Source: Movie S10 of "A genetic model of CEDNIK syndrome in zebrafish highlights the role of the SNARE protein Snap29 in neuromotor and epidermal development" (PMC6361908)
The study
The authors disrupt snap29 in zebrafish, by mutation or by injected morpholino antisense oligos, as a model of the human syndrome CEDNIK, and examine development, including motor neurons and movement.

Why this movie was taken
It belongs to a twitching assay, which counts spontaneous movements of embryos still inside the chorion. Here a population of 26 hpf (hours post fertilization) embryos had been injected with 3 ng of a morpholino against the start codon of bdnf, which encodes a secreted neurotrophin involved in axon growth and pathfinding. Companion movies show uninjected embryos and snap29 and snap25 morphants. Single greyscale view through a stereomicroscope, many embryos in one dish; no fluorescent marker, no panels. The methods state 1 min of recording per assay; frame interval and scale are not given, and many frames in the file are repeats.

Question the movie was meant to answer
How often do embryos given the bdnf morpholino move spontaneously within the chorion at this stage?

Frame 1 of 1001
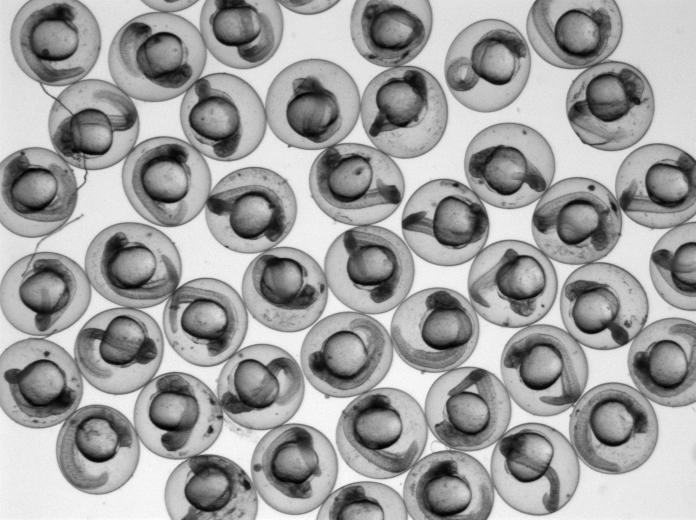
Each embryo here is a small motor system at work inside its own chorion: a head and trunk wrapped around a large round yolk, with the tail extending into the fluid-filled space where it can swing. In zebrafish of about this age, spinal cord neurons drive the first behaviour without needing sensory input. Pacemaker-like interneurons and primary motor neurons, coupled largely by gap junctions, fire in bursts on one side. Motor axons then release acetylcholine onto the trunk muscle, and the tail coils to that side and relaxes. Coiling starts near 17 hpf, peaks within a few hours and is usually waning by 26 hpf, so even healthy embryos should be still most of the time.

The morpholino should block translation of bdnf, and the assay asks whether losing this neurotrophin changes how often the circuit produces a twitch, perhaps through altered motor axon growth.

Roughly forty-five embryos have formed heads, yolks and extended tails, so the body plan is largely in place. Most tails lie in a gentle curve along the chorion, but one embryo holds its tail in a tight loop, which could be a coil under way or a fixed bend. Only later frames can separate posture from contraction.

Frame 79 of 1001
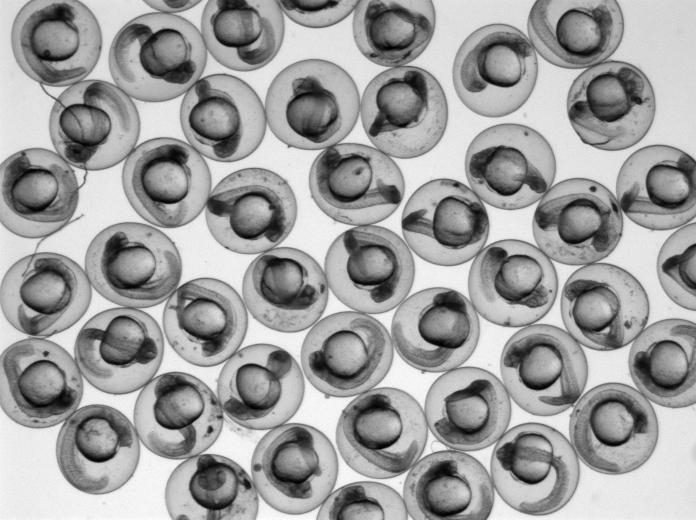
The spinal motor circuit is firing in many of these embryos. The tight loop noted earlier was a coil, not a fixed bend: that embryo's tail loosens over roughly the first thirty frames, rests pointing outward, then is drawn up against the yolk again in a second coil as the interval ends. Just over two-fifths of the clutch moves at least once. One embryo moves repeatedly, rolling its whole body and yolk as its tail pushes against the fluid and chorion, then rests before moving again. Others stay still until a single late movement, and more than half never move.

This burst-and-rest pattern, out of step between touching neighbours, fits rhythm generated within each spinal cord rather than a shared disturbance. In the movers, motor axons must already reach trunk muscle and release enough transmitter to contract it, so the bdnf morpholino has not abolished this pathway. Whether it changes twitch frequency cannot be judged without uninjected siblings, and stillness over this short stretch may simply be the normal pause between coils.

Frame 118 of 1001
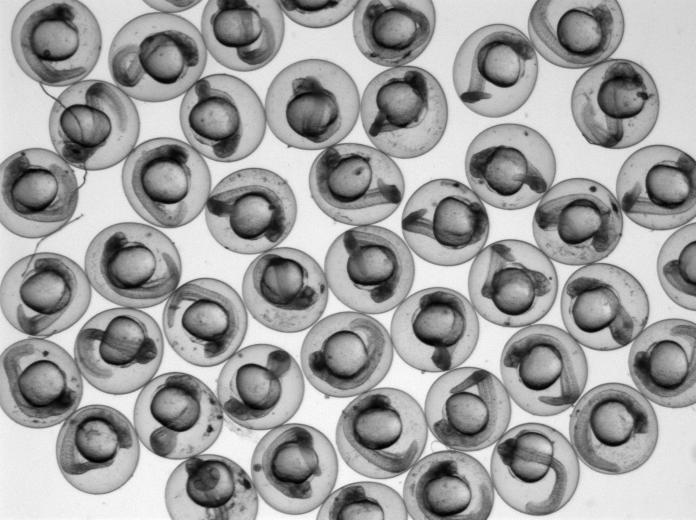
Spinal circuits keep firing in a scattered subset of the clutch, about a third of the embryos, each on its own schedule. Several move early, swinging the tail or rolling the whole body, then hold the new position to the end. That hold is probably rest rather than sustained contraction: once the burst ends and the muscle relaxes, the embryo simply settles where the coil left it. Others relax back instead. The tail just drawn against its yolk re-extends within about ten frames to the same outward pose, and a tail near the dish edge folds in and returns to its starting position, as expected when a coil relaxes without turning the body.

One embryo repositions its tail several times, so its motor circuit can fire again after a short pause. Another stays quiet until the very end, then rolls strongly while its neighbours barely move, strengthening the case for independent rhythms over mechanical disturbance. Many embryos remain still, but whether that reflects bdnf knockdown, normal waning of coiling or long pauses remains open.

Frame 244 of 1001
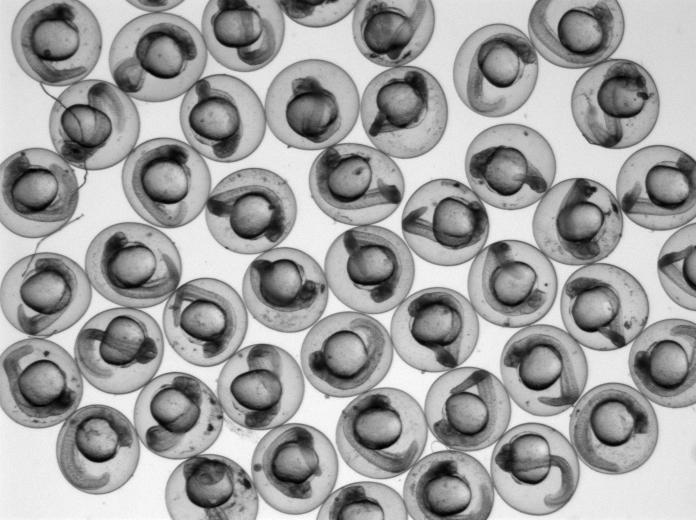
Motor output is now strongly uneven across the clutch, with a few very active spinal circuits beside many quiet ones. One embryo rests briefly, then moves almost without a break for about ninety frames, its yolk turning as the tail sweeps to different sides, so its motor neurons and trunk muscle are being re-engaged without obvious fatigue. One embryo touching it holds its tail still through most of the interval, coils once and slowly re-extends, and another neighbour lies still for most of the interval before one large roll. The two just below them barely move.

Elsewhere, a tail curls more tightly and then returns, a clear coil and relaxation. Comparing only resting postures would therefore undercount twitches.

The unevenness probably reflects small differences in developmental stage or morpholino dose. Repeated movement might also be partly self-stimulated: by this age zebrafish sensory neurons respond to touch, and the tail brushes the chorion. None of this isolates an effect of bdnf.

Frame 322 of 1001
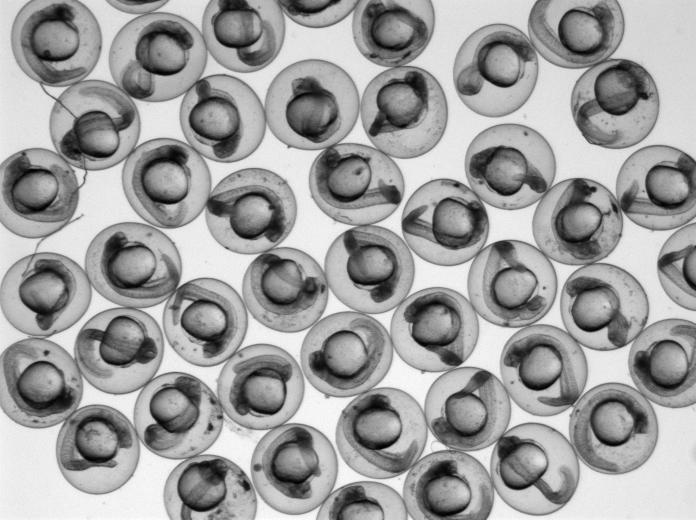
Spinal circuits that had been silent for most of this stretch can still fire abruptly, so stillness does not mean paralysis. One embryo near the lower edge of the clutch holds its tail along the chorion, the segmental muscle blocks visible, until the last moment, when the tail folds tightly beneath the yolk. This is probably a coil caught mid-contraction, with myotomes shortening in sequence along one flank.

Its speckled neighbour instead fires early, swinging its tail under the yolk and resting there, until a second burst brings it back close to its starting pose. The embryo beside that one rests, rolls, partly reverses, then rolls again. Such reversals could reflect bursts on opposite sides of the cord, since paired left-right coils are known at this age (PMC8492062), but which side contracts cannot be seen here. Near the filament, another embryo rolls once at the start and then rests throughout.

Several neighbours, including one with its trunk lying across the yolk, stay still beside these movements. Nearly half the clutch fires at least once, unsynchronized and with no clear decline, and a bdnf effect still requires the uninjected comparison.

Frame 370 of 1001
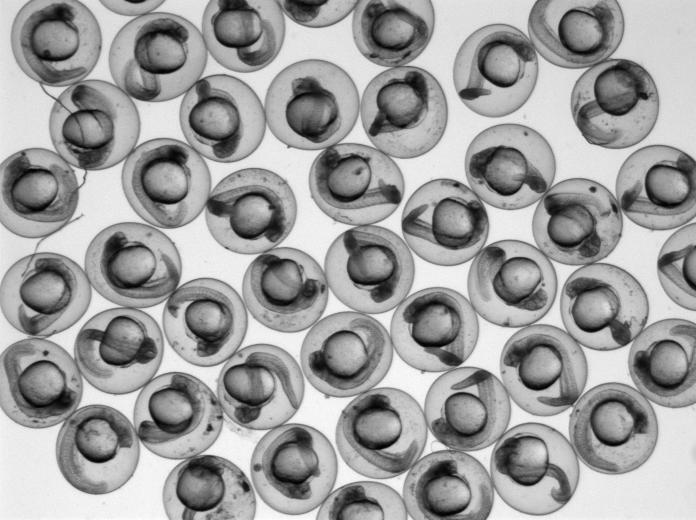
Spinal circuits in this clutch are producing two outcomes from the same kind of burst: coils that relax back to the starting pose, and coils strong enough to turn the whole embryo. The tail folded beneath the yolk last time re-extends along the chorion within about ten frames, folds again in a second coil midway, and lies extended once more by the end, its muscle blocks visible. That confirms the earlier fold as a coil, and shows that this circuit refires soon after relaxing. One embryo draws its tail against the yolk and quickly re-extends it, and another pulls its tail in late and promptly releases it, so its trunk muscle both shortens and relaxes quickly.

A nearby embryo rolls early, rests, then moves again late. Its speckled neighbour stays still, rolls once midway, and holds its new position, probably passively. Embryos beside them barely move, so bursts remain independent.

Motor circuits can therefore fire repeatedly in some bdnf morphants. Partial knockdown, or normal bdnf-independent coiling, could explain this equally well.

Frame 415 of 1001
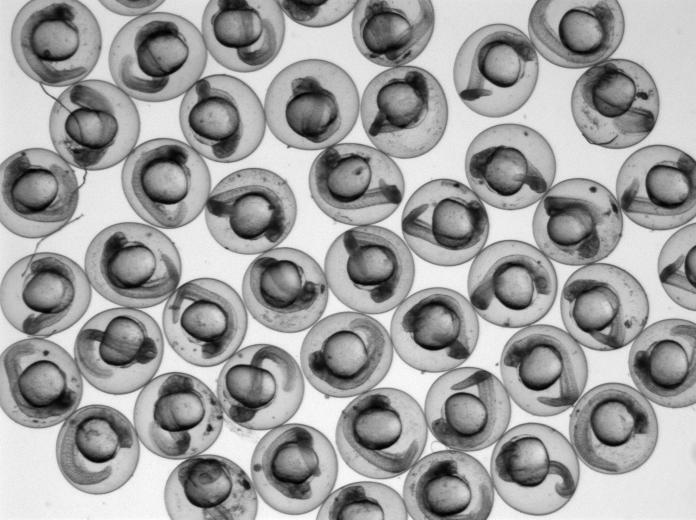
Roughly a third of the clutch fires motor bursts in this stretch, and several embryos on one side of the dish move at almost the same time. One swings its tail beneath the yolk to the opposite side and then settles. Another soon begins a roll that continues through several poses, probably from successive coils rather than one contraction. The embryo lying between them barely moves, so overlapping independent bursts are likelier than a shared jolt, although a weak common stimulus cannot be excluded.

At the dish edge, an embryo's tail sweeps far from its resting pose and then returns, and a hooked tail near the lower edge swings beneath the yolk and settles into its hook again. The hook is therefore a pose this tail can take at rest, not a held contraction or a rigid deformity. Another tail wraps close around the yolk and partly re-extends.

Coiling persists with no obvious decline, so these bdnf morphants retain working neuromuscular output; whether its frequency is normal remains unknown.

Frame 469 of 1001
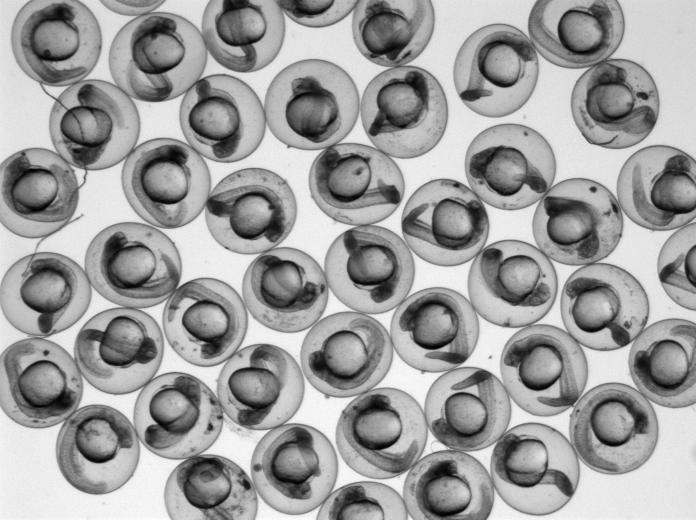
Spinal circuits in neighbouring embryos fire one after another here rather than together. On the side of the dish where near-simultaneous movement raised the possibility of a shared stimulus, one embryo lies still for half the interval, then rolls and swings its tail to the opposite side, its muscle blocks briefly visible. The dish-edge embryo rolls next and shifts its tail again, and a third moves only at the end. The embryo lying among them stays quiet throughout, favouring independent rhythms.

Another embryo sweeps its tail across and is back by the next sampled moment, as expected of a brief motor burst followed by relaxation. Others settle in new positions, probably passively. The hooked tail straightens early, in one brief movement, and stays that way, so relaxed trunk muscle can leave the same tail in more than one shape.

Coiling thus persists in these bdnf morphants, with long pauses in many, but its frequency still needs the uninjected comparison.

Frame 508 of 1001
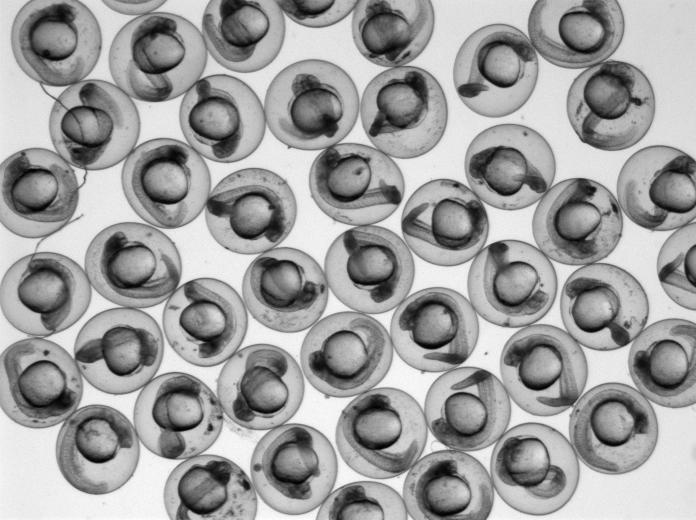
Spinal circuits here fire in two waves, a few embryos early and a larger group near the end, in about two-fifths of the clutch. A speckled embryo near the lower edge rolls at once, sweeping its tail beneath the yolk in one continuous movement of about fourteen frames, then rests with it curled below. Its neighbours stay quiet until late: one with its trunk lying across the yolk, almost motionless since the recording began, now draws in its tail and points it outward, another shortens its tail against the body and partly re-extends it, and a third rolls last.

Elsewhere a second embryo makes its first large movement, its tail sweeping round the yolk, and others roll or tuck their tails in this late phase. About ten onsets fall within some ten frames. That could be a weak shared disturbance, but independent rhythms in so many embryos produce clusters this large by chance, and several touching neighbours stay still. Earlier, one embryo's tail tucks in and then swings back out, a complete coil and relaxation.

Half a recording of silence in these bdnf morphants can therefore still end in a strong coil, so a short count would miss slow twitchers.

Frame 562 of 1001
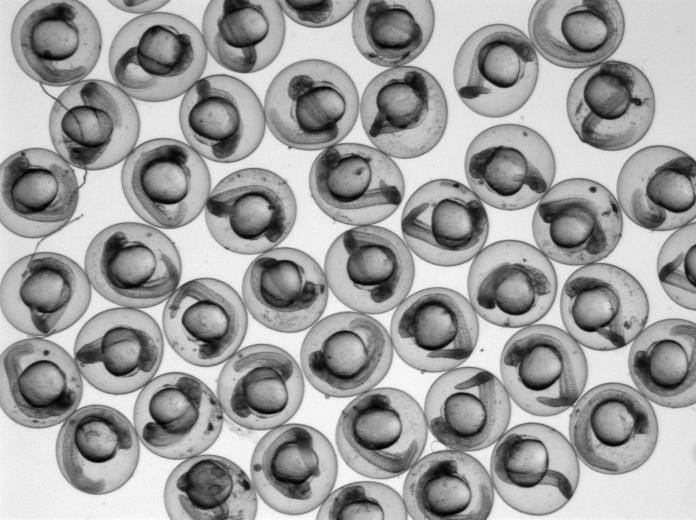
Spinal circuits in a group of neighbouring embryos fire within a short span, each producing a different outcome. One embryo pulls its outward-folded tail against the yolk and has released it by the next sampled moment. The embryo beside it then rolls with its tail drawn in, and slowly regains nearly its starting pose. Soon afterwards three adjacent embryos move almost together: two turn to new orientations and hold them, while the third tucks its tail and largely re-extends it.

Two others touching this group stay still. Independent bursts overlapping by chance remain plausible, but movement passed between touching chorions could also trigger a neighbour whose sensory neurons already respond to touch. Synchrony alone therefore cannot show that every twitch is spontaneous.

Elsewhere, one embryo changes pose at nearly every sampled moment, and another unrolls its curled tail and keeps it extended. Coiling in these bdnf morphants shows no decline, and recovery between bursts remains quick in the active ones.

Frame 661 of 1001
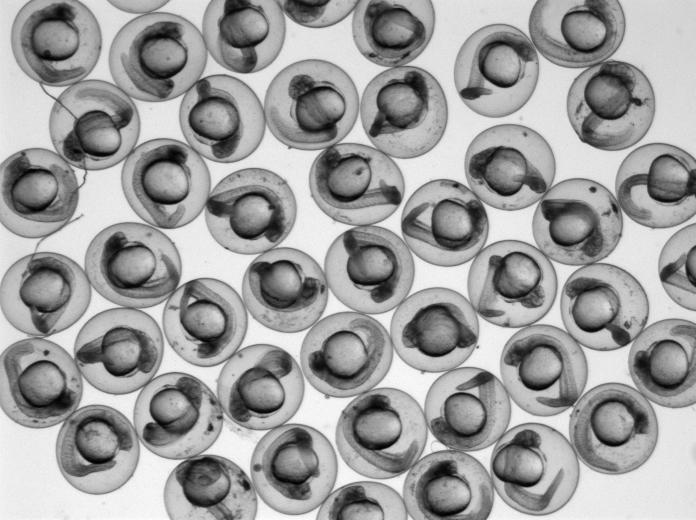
Spinal circuits in some embryos drive repeated moves, while most of the clutch rests. Near the lower edge one circuit turns steadily rhythmic: its tail folds beneath the yolk and re-extends four times in about a hundred frames, one coil roughly every twenty-eight frames. Each coil contracts within a few frames, bends to the same side and relaxes more slowly, as expected of a pacemaker repeatedly driving one flank.

One embryo near the dish edge instead rolls early, returns almost to its starting orientation midway, then rolls back and stays. A nearby embryo starts later, turning over, recovering nearly its original pose with its tail more extended, and turning again at the end. Bursts on alternating sides of the cord could produce these reversals, although shape and weight may also let an embryo settle into a few favoured orientations, so pose changes need not equal coil number. Their timing differs and the embryos around them barely move, which favours independent rhythms over touch passed between chorions.

Also near the lower edge, an outward-pointing tail tucks against the yolk, re-extends, then swings elsewhere, so relaxation precedes another burst. The embryo by the filament stays quiet until past midway, then rolls. Coiling continues in these bdnf morphants without clear decline.

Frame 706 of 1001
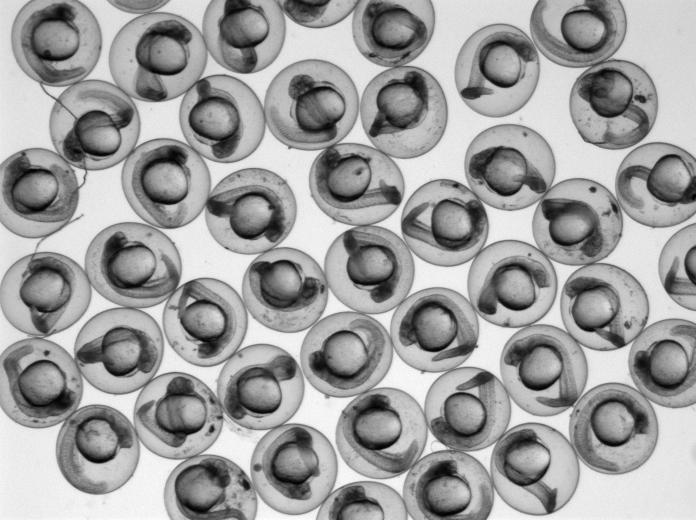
Spinal circuits in a cluster of embryos near the dish edge fire in quick succession, yet a speckled embryo lying among them stays still, as does the one beside it. That argues against touch passed between chorions as the main trigger here.

One member of the cluster rolls early, rests with its tail along the yolk, then turns over late, so a clear pause separates at least two bursts. Its neighbour with the outward-pointing tail tucks it in, then re-extends it to a different position over several sampled moments. The edge embryo with a hooked tail uncurls it briefly and is nearly back to its hook soon after, a transient movement that a comparison of start and end poses would miss. A heavily speckled embryo above stays almost quiet until late, then swings its tail to the opposite side.

Elsewhere, one embryo folds over and recovers, and two near the lower edge move only at the end. Repeated firing still shows that neuromuscular output works in these presumed bdnf morphants, without showing whether its rate is normal.

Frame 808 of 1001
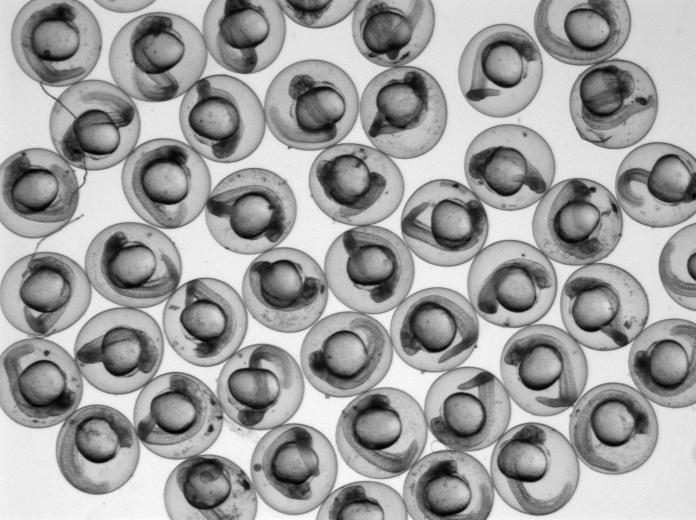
Spinal circuits in these embryos produce single coils, short runs of bursts and widely spaced repeats side by side. The clearest change is in an embryo near the middle of the dish, which has shown only two slight tail shifts since the recording began. It is still for half this interval, then keeps moving, its body turning and tail swinging through several poses, probably from repeated bursts. A circuit that looked silent was therefore capable of sustained output.

Another embryo turns over, rests for several sampled moments, then moves again and recovers nearly its original pose, so two periods of motor output are separated by a quiet gap. Its neighbour draws its tail across the yolk and then re-extends it, as expected when trunk muscle shortens and then relaxes. A speckled embryo beside these rolls only at the end.

The embryo lying among them with its tail folded back stays motionless throughout, which again fits independent rhythms better than a shared jolt. Near the lower edge, one embryo alternates between two recurring orientations, with rests between turns. Pose changes therefore remain an imperfect count of twitches. Coiling persists in these presumed bdnf morphants, with no obvious decline.

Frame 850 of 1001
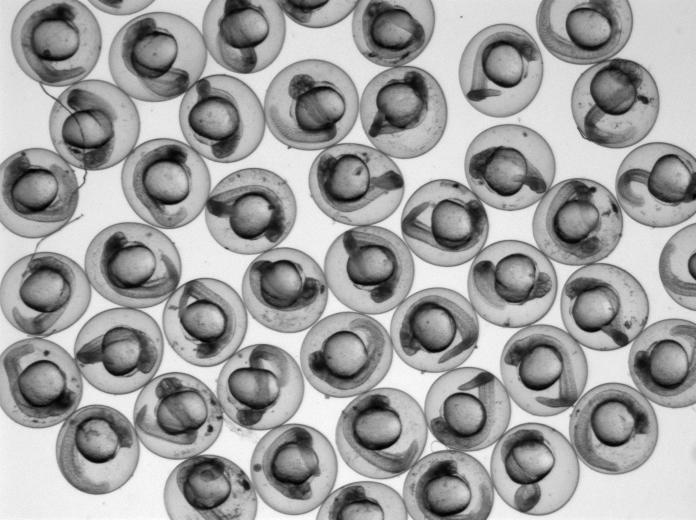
Spinal circuits in about a quarter of the clutch fire in this stretch, mostly as one brief bout followed by a long rest. The dish-edge embryo swings its tail to the opposite side of its yolk at the start and then holds still. A second embryo nearby rolls a little later, is caught partway through the turn, and then stays put with its brain end turned toward us. The embryos lying between these two barely move, so no strong jolt passes through them.

A third embryo shows the contrast: it extends its tail, holds it out, tucks it sharply, and re-extends it to nearly the same place. Its trunk muscle probably shortened and relaxed in a second burst, leaving start and end poses that miss this later coil. The embryo by the filament turns through two poses before resting, while two near the lower edge move only at the end.

Most presumed bdnf morphants are quiet, but the staggered onsets show that coiling continues.

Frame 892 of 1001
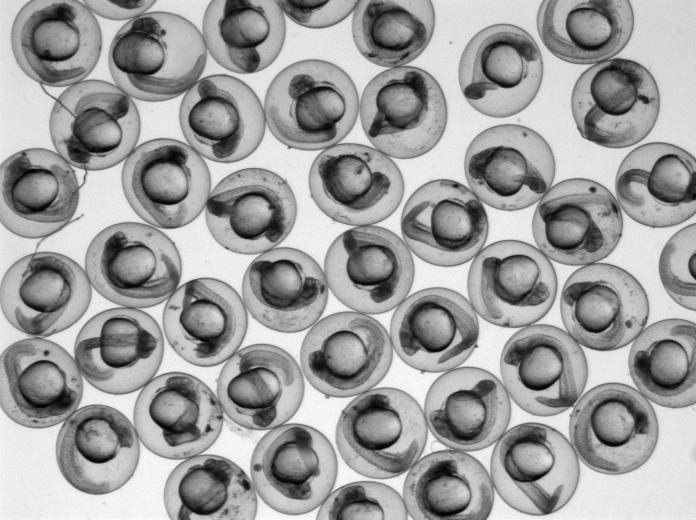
Spinal circuits in over two-fifths of the clutch fire in this stretch, up from about a quarter, in an early scatter and a larger late group. One embryo in the open middle of the dish turns over in successive poses, rests for about half the interval, then rolls back close to its first orientation. Nearer the lower edge, another swings its folded tail outward, holds it there, and draws it in again only at the end. Both therefore show separate bouts with a quiet gap, the pattern expected of intermittent bursting. A third keeps its tail pointing outward for most of the stretch, then rolls late with the tail folding in.

Late on, several others join: a tail tucks in beside the yolk, a speckled embryo rolls after long stillness, and an embryo that has hardly moved since the start makes one small, brief shift. Three embryos lying among these movers, two with sharply folded tails, stay motionless, again arguing against a strong jolt, though not against a weak shared stimulus. Independent rhythms can also overlap this much by chance.

Such swings in the number of movers make a short count unreliable, and coiling still shows no decline in these presumed bdnf morphants.

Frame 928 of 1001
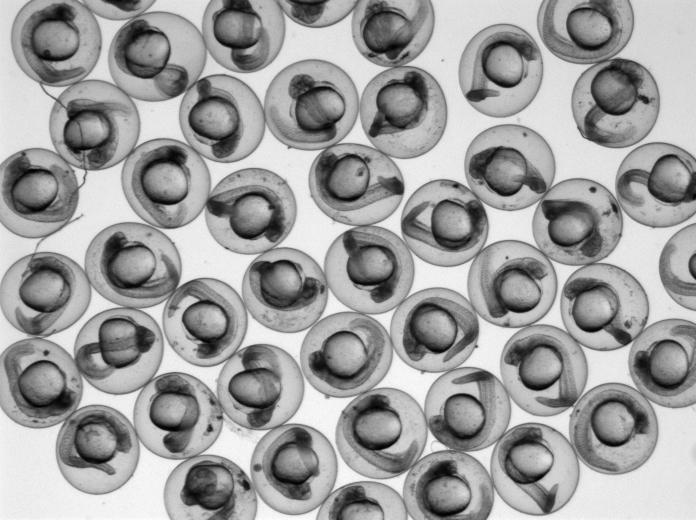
A spinal motor circuit in one embryo near the middle of the dish drives a coil that can be followed through its recovery. Its tail folds tightly over the yolk within about eight frames, then takes about eighteen more to swing halfway back out, and the embryo nearly regains its starting pose. This embryo's earlier coils showed the same fast fold and slow return, so the asymmetry belongs to the animal rather than to one chance movement. A burst probably shortens the trunk muscle on one side, after which the body unbends passively, perhaps slowed by the fluid and by its tight fit in the chorion. A weaker second burst could also slow the recovery.

About a third of the clutch moves, with onsets scattered throughout. One neighbour extends its tail early and keeps it out, while another shifts its tail, rests, and rolls only at the end. Near the lower edge, an embryo coils, quickly recovers, then tucks its tail again after a pause. Two embryos with folded tails beside these movers stay still, again favouring independent rhythms. Coiling therefore continues in these presumed bdnf morphants, without establishing a normal rate.

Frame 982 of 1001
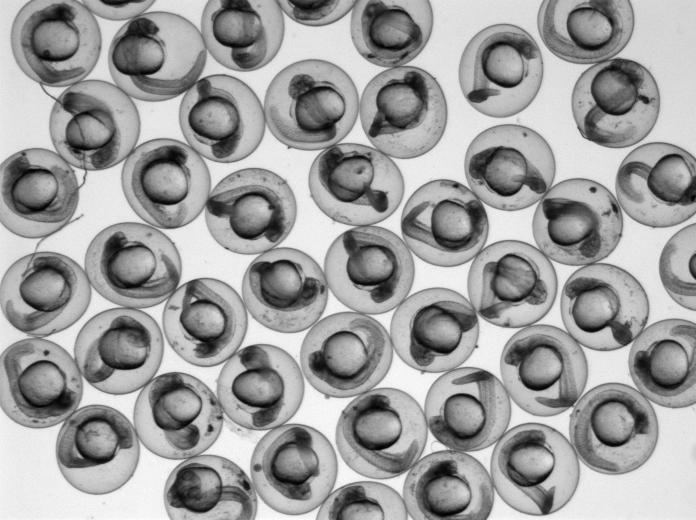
Spinal circuits in about two-fifths of the clutch fire in this stretch, and one embryo near the middle of the dish shows a motor bout building from rest. It lies still with its tail out for about half the interval, then rolls, draws the tail against the yolk and partly re-extends it in a new direction, probably through one strong burst or a short run of them. The embryo with its trunk across the yolk, quiet for most of the recording, also starts rolling midway and passes through several poses.

Another embryo regains an extended tail early, rests, then turns over at the last moment, shortly after its touching neighbour folds in its own tail following long stillness. Touch passed through the chorions could link this pair. However, two folded-tail embryos touching the first one stay motionless, so chance overlap remains plausible.

Near the lower edge, a tail tucks in and is back near its starting pose within a few sampled moments, a coil and relaxation invisible in the end poses. With the recording almost over, these presumed bdnf morphants still coil intermittently without obvious decline; whether the rate is altered needs counts from uninjected siblings.

